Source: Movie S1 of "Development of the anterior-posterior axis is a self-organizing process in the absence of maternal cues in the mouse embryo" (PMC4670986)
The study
The authors culture mouse embryos outside the mother under several conditions, and follow reporter lines and labelled cells, to test whether specification of the anterior-posterior axis needs interaction with maternal tissue or mechanical confinement. Their focus is the distal visceral endoderm (DVE), a signalling centre whose cells express the Nodal antagonists Cer1 and Lefty1.

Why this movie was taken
It belongs to the experiments starting before implantation. Cer1-GFP embryos were recovered at E3.5 and cultured in vitro on plastic plates, with no maternal tissue. Green is GFP from the Cer1 reporter, used as a live marker of DVE cells; grey is transmitted light. Single panel, with two embryos partly in view in the first frame. The printed scale bar is 20 µm. 72 frames; the frame interval is not stated. The tiny clock at lower right is hard to read and seems not to give real culture time, so elapsed time is uncertain.

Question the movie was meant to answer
Is the Cer1-GFP reporter expressed as an E3.5 embryo develops in culture without the mother, and if so, when and where?

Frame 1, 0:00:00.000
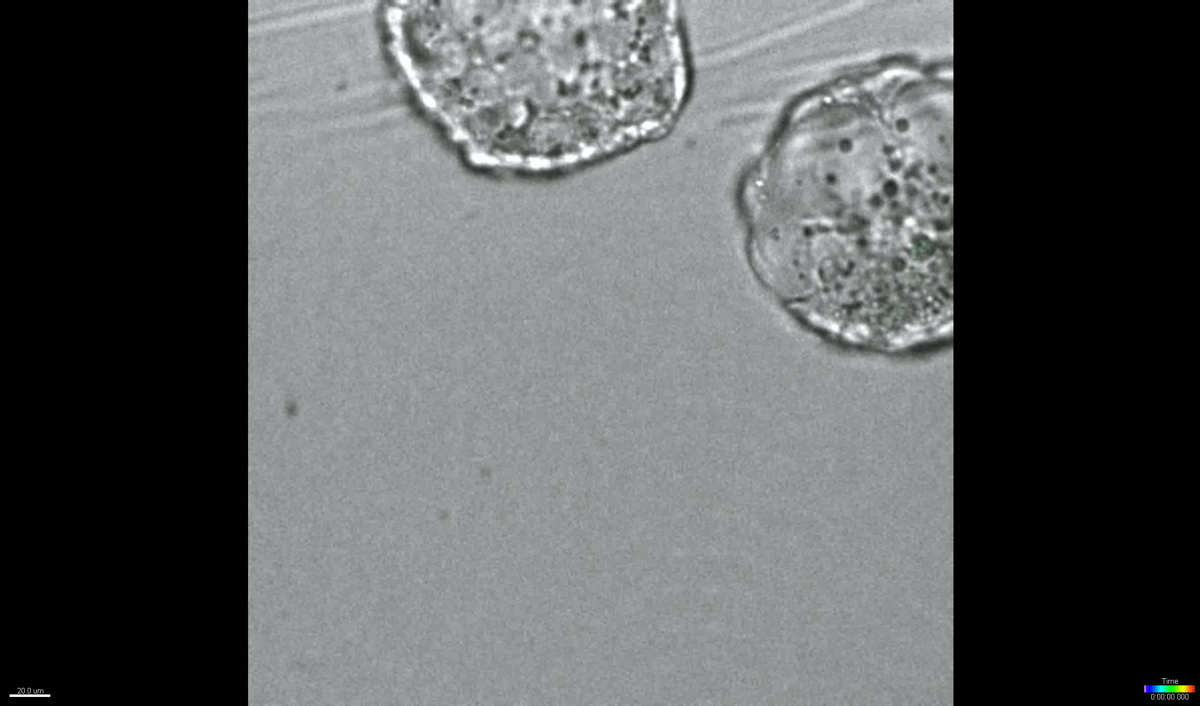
These are two mouse blastocysts, each a shell of trophectoderm around a fluid-filled blastocoel and an inner cell mass. The trophectoderm pumps ions and water inward to inflate the cavity and, in the uterus, mediates implantation. The inner cell mass normally sorts into epiblast and primitive endoderm, whose descendants form the visceral endoderm. After implantation, distal cells of that layer become the DVE and secrete Cer1 and Lefty1, which restrain Nodal and help set the anterior-posterior axis. Other work has found Cer1 or Lefty1 in some primitive endoderm cells even before implantation, so an early signal need not mean a DVE has formed. Here the embryos have only plastic and medium, which tests whether Cer1 can switch on without maternal tissue.

Both embryos are still rounded and separate, with no outgrowth over the plate. The more completely visible one has thin, bulging trophectoderm cells along its edge, a clearer region that is probably blastocoel, and a denser granular region that is probably inner cell mass. Cer1-GFP is nearly absent: only faint specks lie within that granular region, either weak early expression or autofluorescence. The other embryo shows no convincing signal, though much of it is out of view.

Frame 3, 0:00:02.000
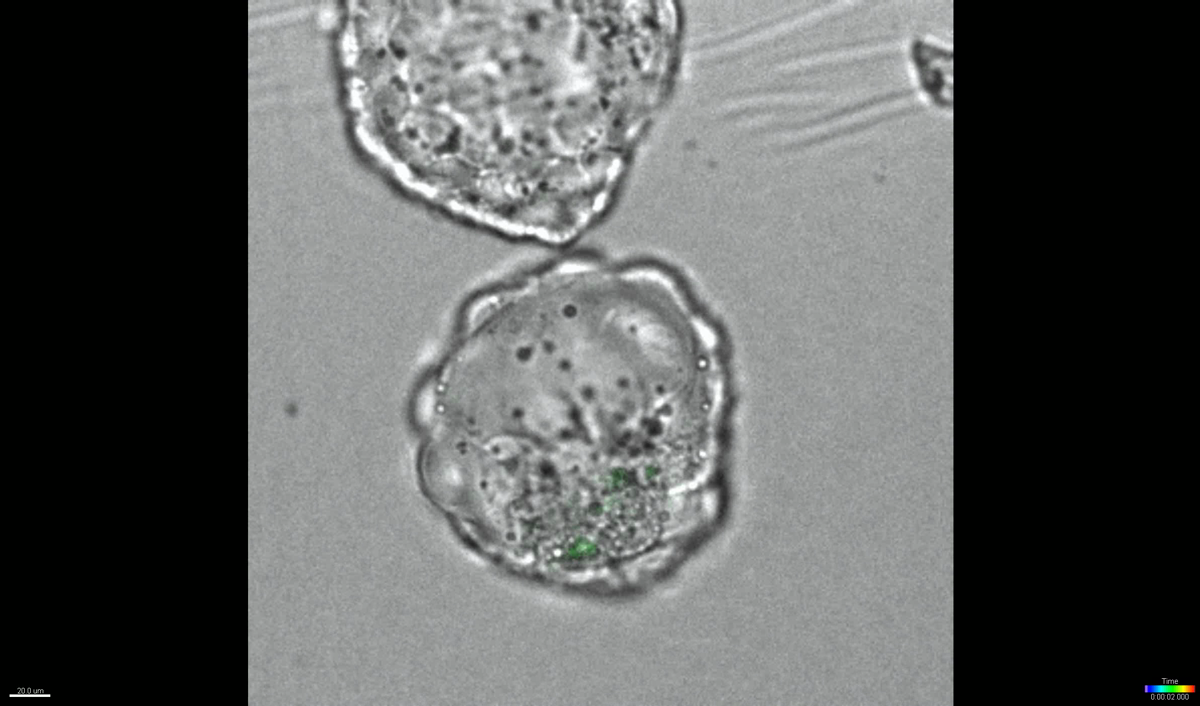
Cer1-GFP is becoming easier to detect in the inner cell mass of the embryo now fully in view, suggesting that a few cells there are beginning to express the reporter without maternal tissue. The signal forms several small patches, the brightest at the outer side of the dense, granular mass, near the overlying trophectoderm. Patches stay within this mass as the embryo shifts and turns, which makes real expression more likely than stray autofluorescence, although a change of focal plane could account for part of the brightening. The scattered pattern would fit primitive endoderm precursors, which in other studies are mixed among epiblast precursors before sorting to the cavity surface. Epiblast precursors are as likely: Lefty1, the related Nodal antagonist, appears first in them at E3.5 and only later in primitive endoderm (PMC5686177). Cell identity is not shown here, and no DVE has formed.

The embryo's displacement until it meets its neighbour is probably passive drift and rolling, so its trophectoderm has not yet anchored to the plate. Its clear blastocoel remains inflated, indicating that the epithelial seal is holding. The neighbour still shows no convincing Cer1-GFP.

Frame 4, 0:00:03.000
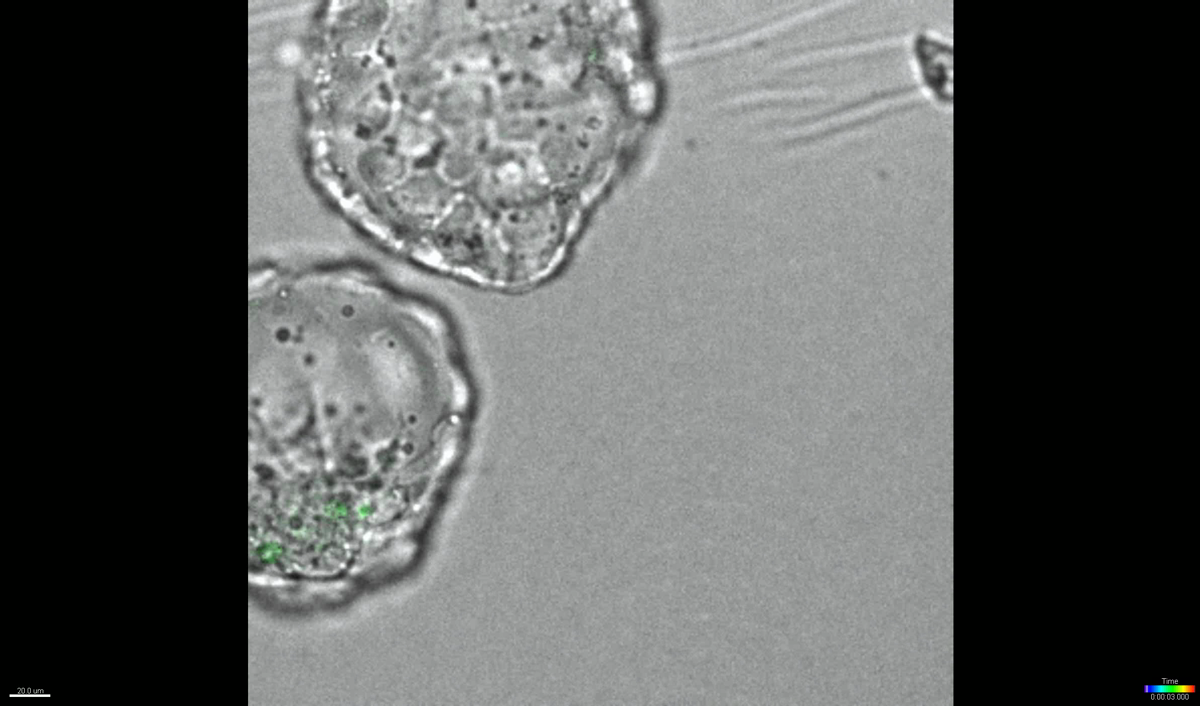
The same few inner cell mass cells appear to be gaining Cer1-GFP: the embryo's total signal roughly doubles in one frame interval, although part of the mass has slid out of view, and most of the gain is in the patches nearer the blastocoel. The patches turn together by about 35° and keep their spacing, with the one near the overlying trophectoderm still some 39 µm from the nearest deeper one. This supports signal belonging to the embryo's cells and shows no clear sorting over this interval. A change of focal plane could exaggerate the brightening, and because GFP is long-lived it could persist even if transcription fluctuates.

The neighbour now has a faint speck near one edge, but one weak spot could be autofluorescence or a cell entering focus. Its rounded cell outlines are also clearer, probably because the focal plane crosses different cells, so they need not reflect a change in cell shape.

Both embryos shift without outgrowth, so their trophectoderm probably remains unattached. The visible blastocoel stays inflated, and expression continues without implantation or firm anchorage to the plate.

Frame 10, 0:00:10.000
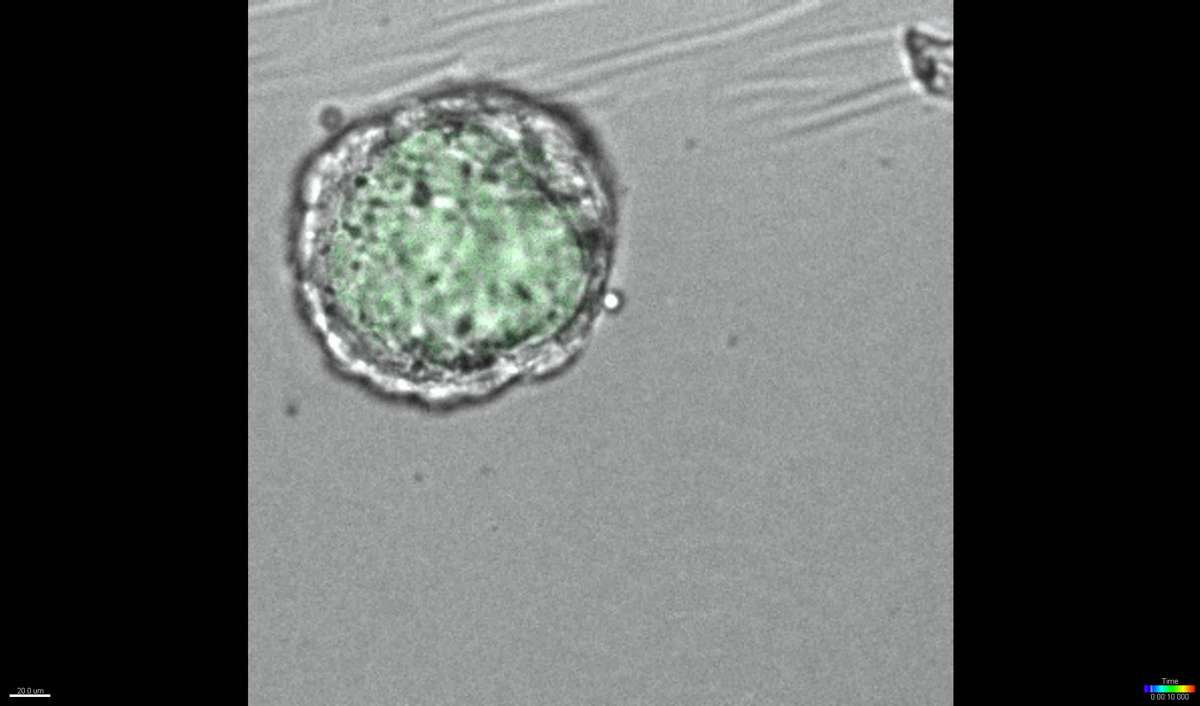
The remaining blastocyst appears to have lost much of its blastocoel fluid in a quick collapse, then slowly refilled. It shrinks sharply within one frame interval, to roughly four-fifths of its earlier width, then rounds up and widens with each frame. In other blastocysts, trophectoderm contraction or a brief leak in its tight junctions empties the cavity, and ion pumping then draws water back in. Recovery suggests the epithelium resealed.

As it refills, a diffuse signal in the Cer1-GFP channel builds up, filling a sharply bounded area inside the outer wall but largely sparing the granular mass that is probably inner cell mass. This pattern does not look like a local group of DVE cells. It could be GFP or autofluorescent material in the cavity fluid, or cells lining the cavity seen face-on. A few faint specks lie at the inner cell mass–cavity border, where primitive endoderm would form, but their identity is unproven.

The embryo with the earlier patches has drifted away, so its expression cannot be followed.

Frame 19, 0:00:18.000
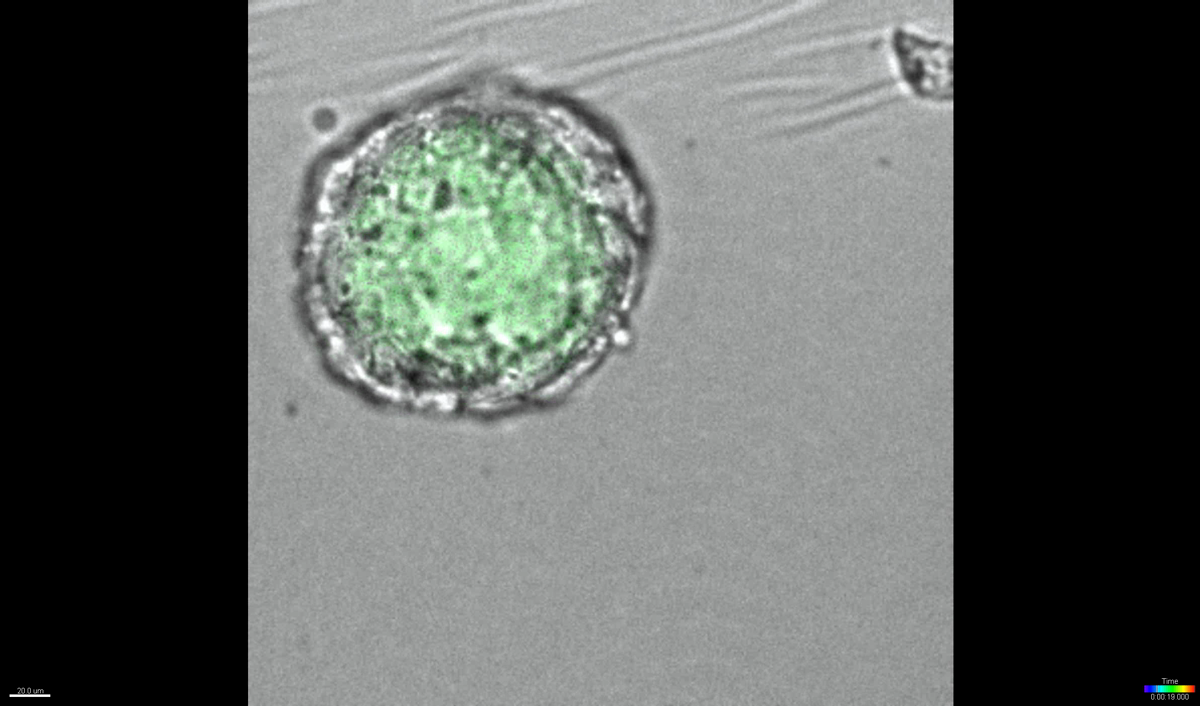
The blastocyst keeps cycling between filling and contraction. It shrinks by about 8%, re-expands, then collapses by about 13% of its width within one frame interval, roughly a third of its volume. Its trophectoderm cells bulge like beads as wall tension drops, then flatten as the cavity refills over the next three intervals. It ends about 6% wider than it began, so the trophectoderm is probably still pumping ions and resealing its junctions. No cells spread onto the plate.

The diffuse signal in the Cer1-GFP channel follows the cavity: its total falls by more than half in the deeper collapse, nearly recovers within two intervals, and ends about twice as strong as at the start. Expelled fluorescent fluid could explain the fall, but refilling should dilute what remains, so the recovery weakens that explanation unless cells keep releasing material. Increasing reporter in cells lining the cavity, perhaps primitive endoderm derivatives seen face-on, would fit the recovery better. Accumulating autofluorescence, or a changing distance between the focal plane and the wall as the embryo inflates, remains possible. The signal stays broad and spares the outer trophectoderm wall, with no localized group of cells resembling a DVE.

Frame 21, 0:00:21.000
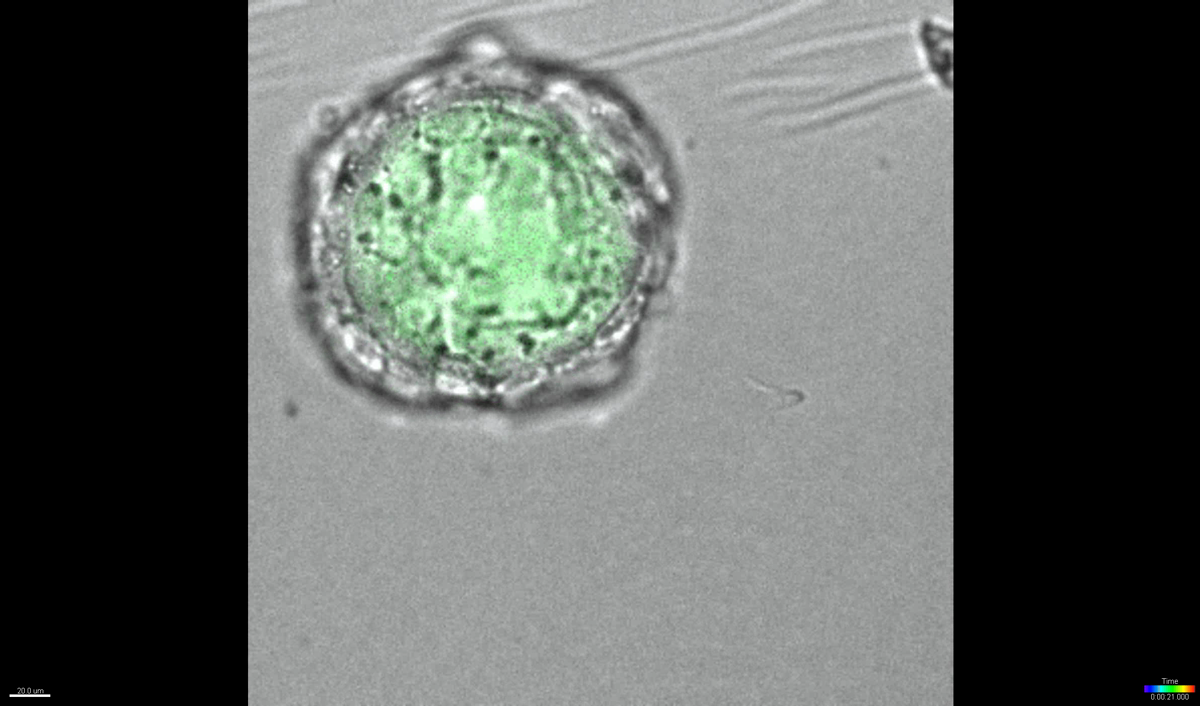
The blastocyst expands through this interval with no visible collapse, ending about 7% wider, at a fairly even pace. Its trophectoderm is probably still pumping fluid inward behind sealed junctions, as before. The outer wall also becomes more uneven: it bulges at one end and forms a blurred lobe at the opposite side. These could be trophectoderm cells starting to protrude or loosen, or parts of the wall leaving focus. I see no clear spreading on the plate.

The Cer1-GFP channel brightens, its total rising by about a quarter, mostly in the first half of the interval, and its area grows with the embryo, again sparing the outer wall. Rounded cell outlines and dark granules are visible within this area, so a cell layer or mass lies there. That is compatible with reporter-expressing cells seen face-on, but the signal does not follow individual outlines, and its brighter centre could equally come from a thicker light path through fluorescent fluid. No restricted, DVE-like group has emerged.

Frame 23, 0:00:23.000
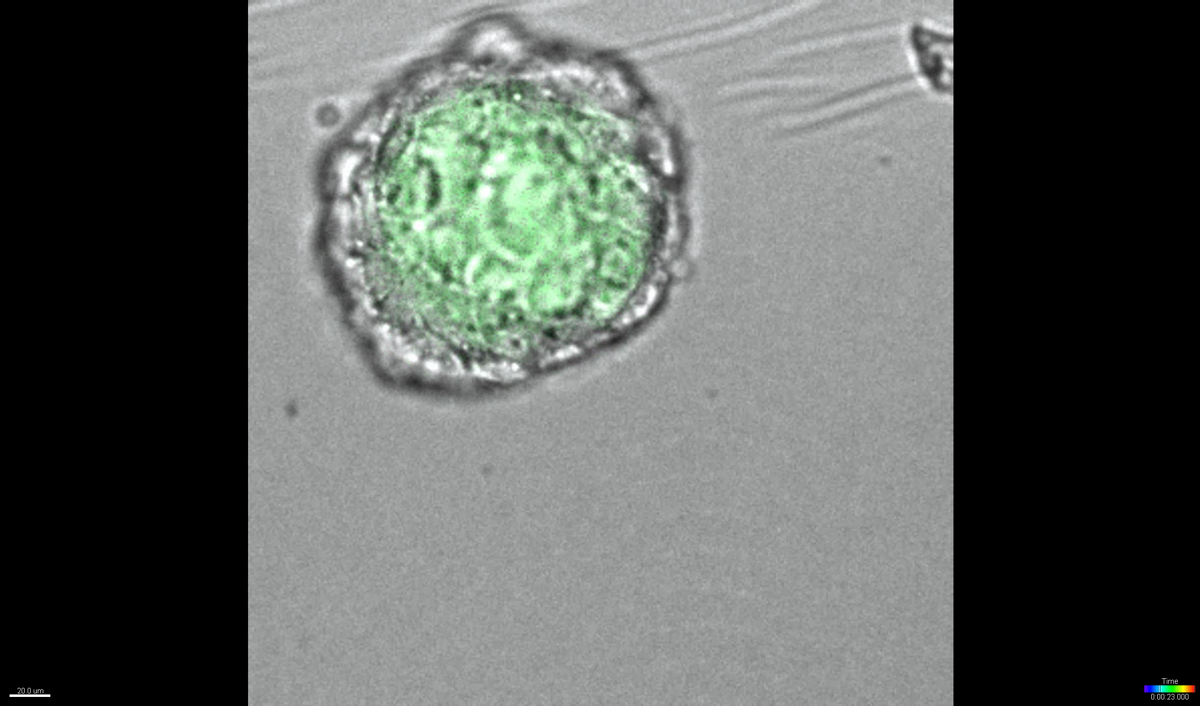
The blastocyst contracts modestly and then partly refills, so its trophectoderm is probably still alternating between contraction or brief leakage and fluid pumping. It loses about 7% of its width in one frame interval and regains roughly half in the next. The blurred lobe noted earlier disappears during the contraction, so it was a transient bulge or out-of-focus wall rather than the start of outgrowth. A rounded bulge at one end persists and enlarges slightly, leaving the wall uneven, but no cells spread onto the plate.

The Cer1-GFP channel stays broadly as bright, still inside the outer wall. Its smooth centre gives way to crowded, rounded outlines that rearrange between frames, suggesting that cells occupy or cover much of this region. This makes fluorescent fluid alone less likely, although the patchiness partly reflects transmitted-light contrast and does not prove which cells carry GFP. No DVE-like restriction is apparent.

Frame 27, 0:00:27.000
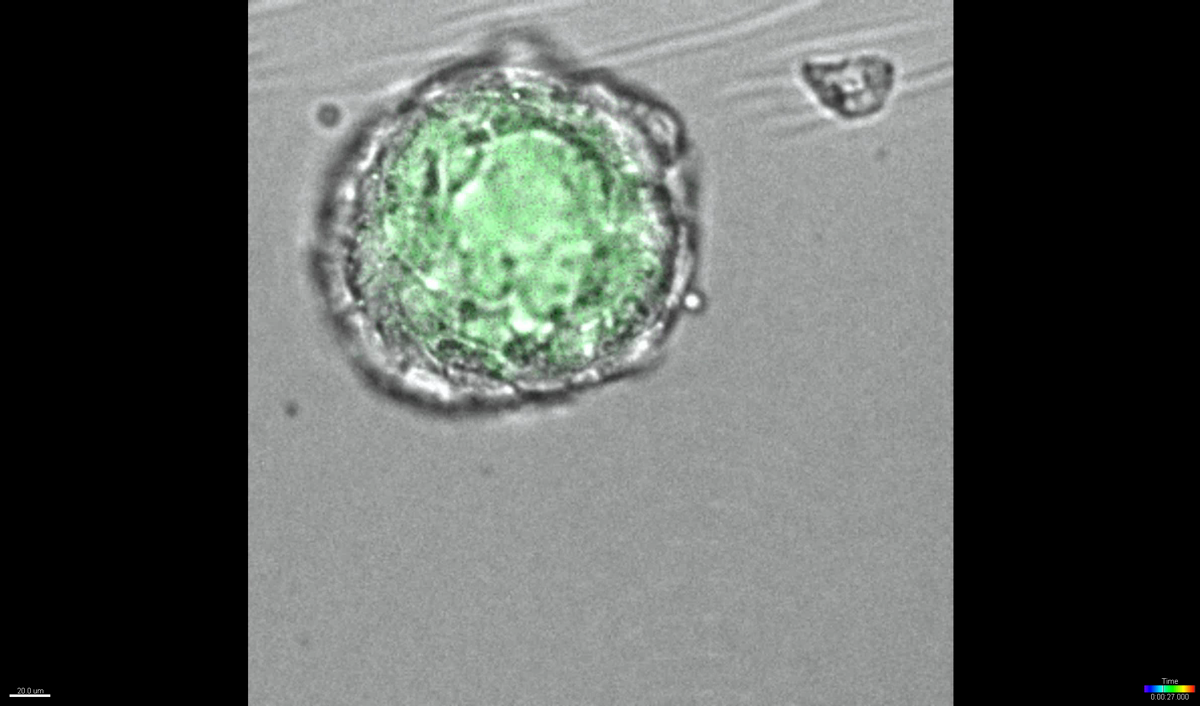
The blastocyst goes through another fill-and-collapse cycle, so its trophectoderm is still pumping fluid and resealing. It widens by roughly 8% over two frame intervals, loses about that much in the next, then regains nearly half. The wall looks smoother and tighter just after the contraction, unlike the beaded wall after an earlier collapse. The blurred bulge at one end persists without extending, and no trophectoderm cells spread onto the plate.

The Cer1-GFP channel swings with the cavity, still sparing the outer wall: its total rises by about a fifth as the embryo widens, falls by a quarter with the contraction and then partly recovers. By the end, a smooth, rounded central zone with a sharp curved edge stands out, ringed by granular, cell-like material. The reporter signal itself fades gradually from centre to rim with no step at that edge, and it did so before the contraction too. The edge is therefore more likely a cavity or cell boundary brought into view by a tilt or focal shift than the border of a compact, reporter-expressing group. A gradual central maximum fits fluorescence spread through a rounded volume, so the fluid explanation remains open, and it does not identify a DVE.

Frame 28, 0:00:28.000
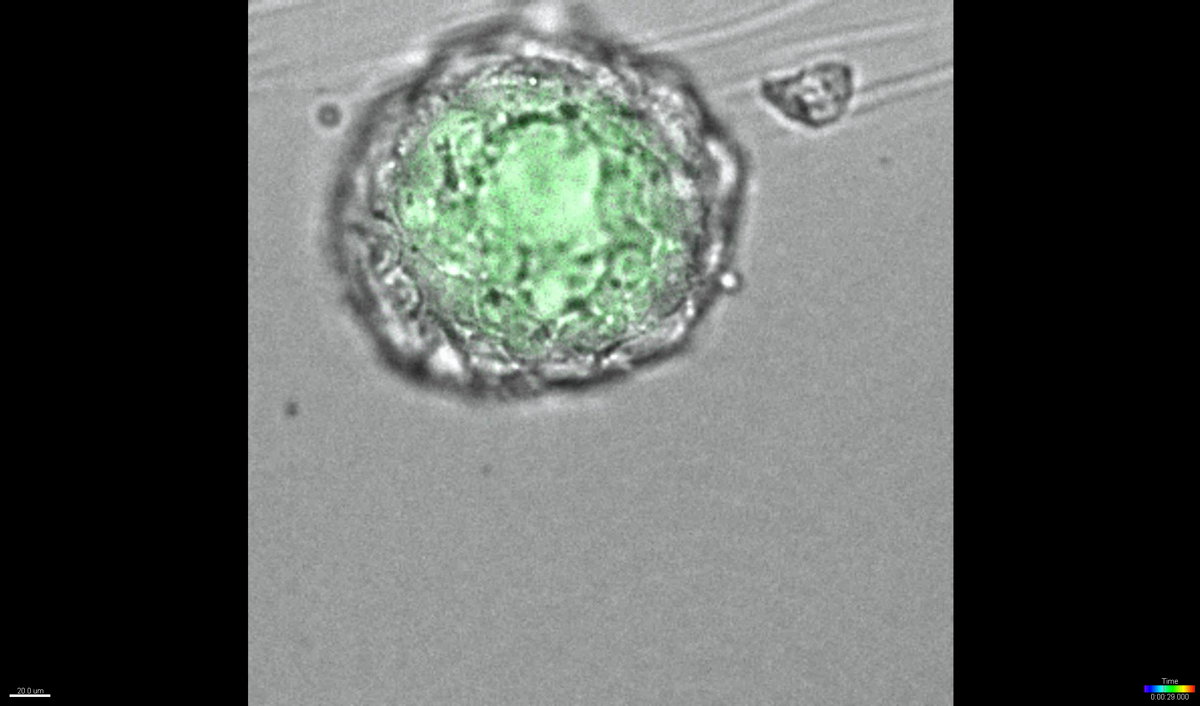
The outer trophectoderm layer widens around an inner compartment that does not grow with it, so this expansion looks different from simple cavity refilling. The embryo gains roughly 7% in width, but the Cer1-GFP-positive region keeps nearly the same width, and the unlabelled rim broadens, most clearly along one side, where rounded cell outlines now lie between the signal and the outer edge. Trophectoderm cells may be rounding up or loosening there, or fluid may be collecting beneath them; a focal shift could also expose more of the rim. No cells spread onto the plate.

The smooth central zone narrows and loses its even curve, taking on a straighter, indented edge where granular, cell-like material abuts it. That fits a residual cavity shaped by surrounding cells better than a compact ball of cells, though a turn of the embryo could do the same. Cer1-GFP remains broad and does not increase with the expansion, its total falling by about 5%, without DVE-like restriction.

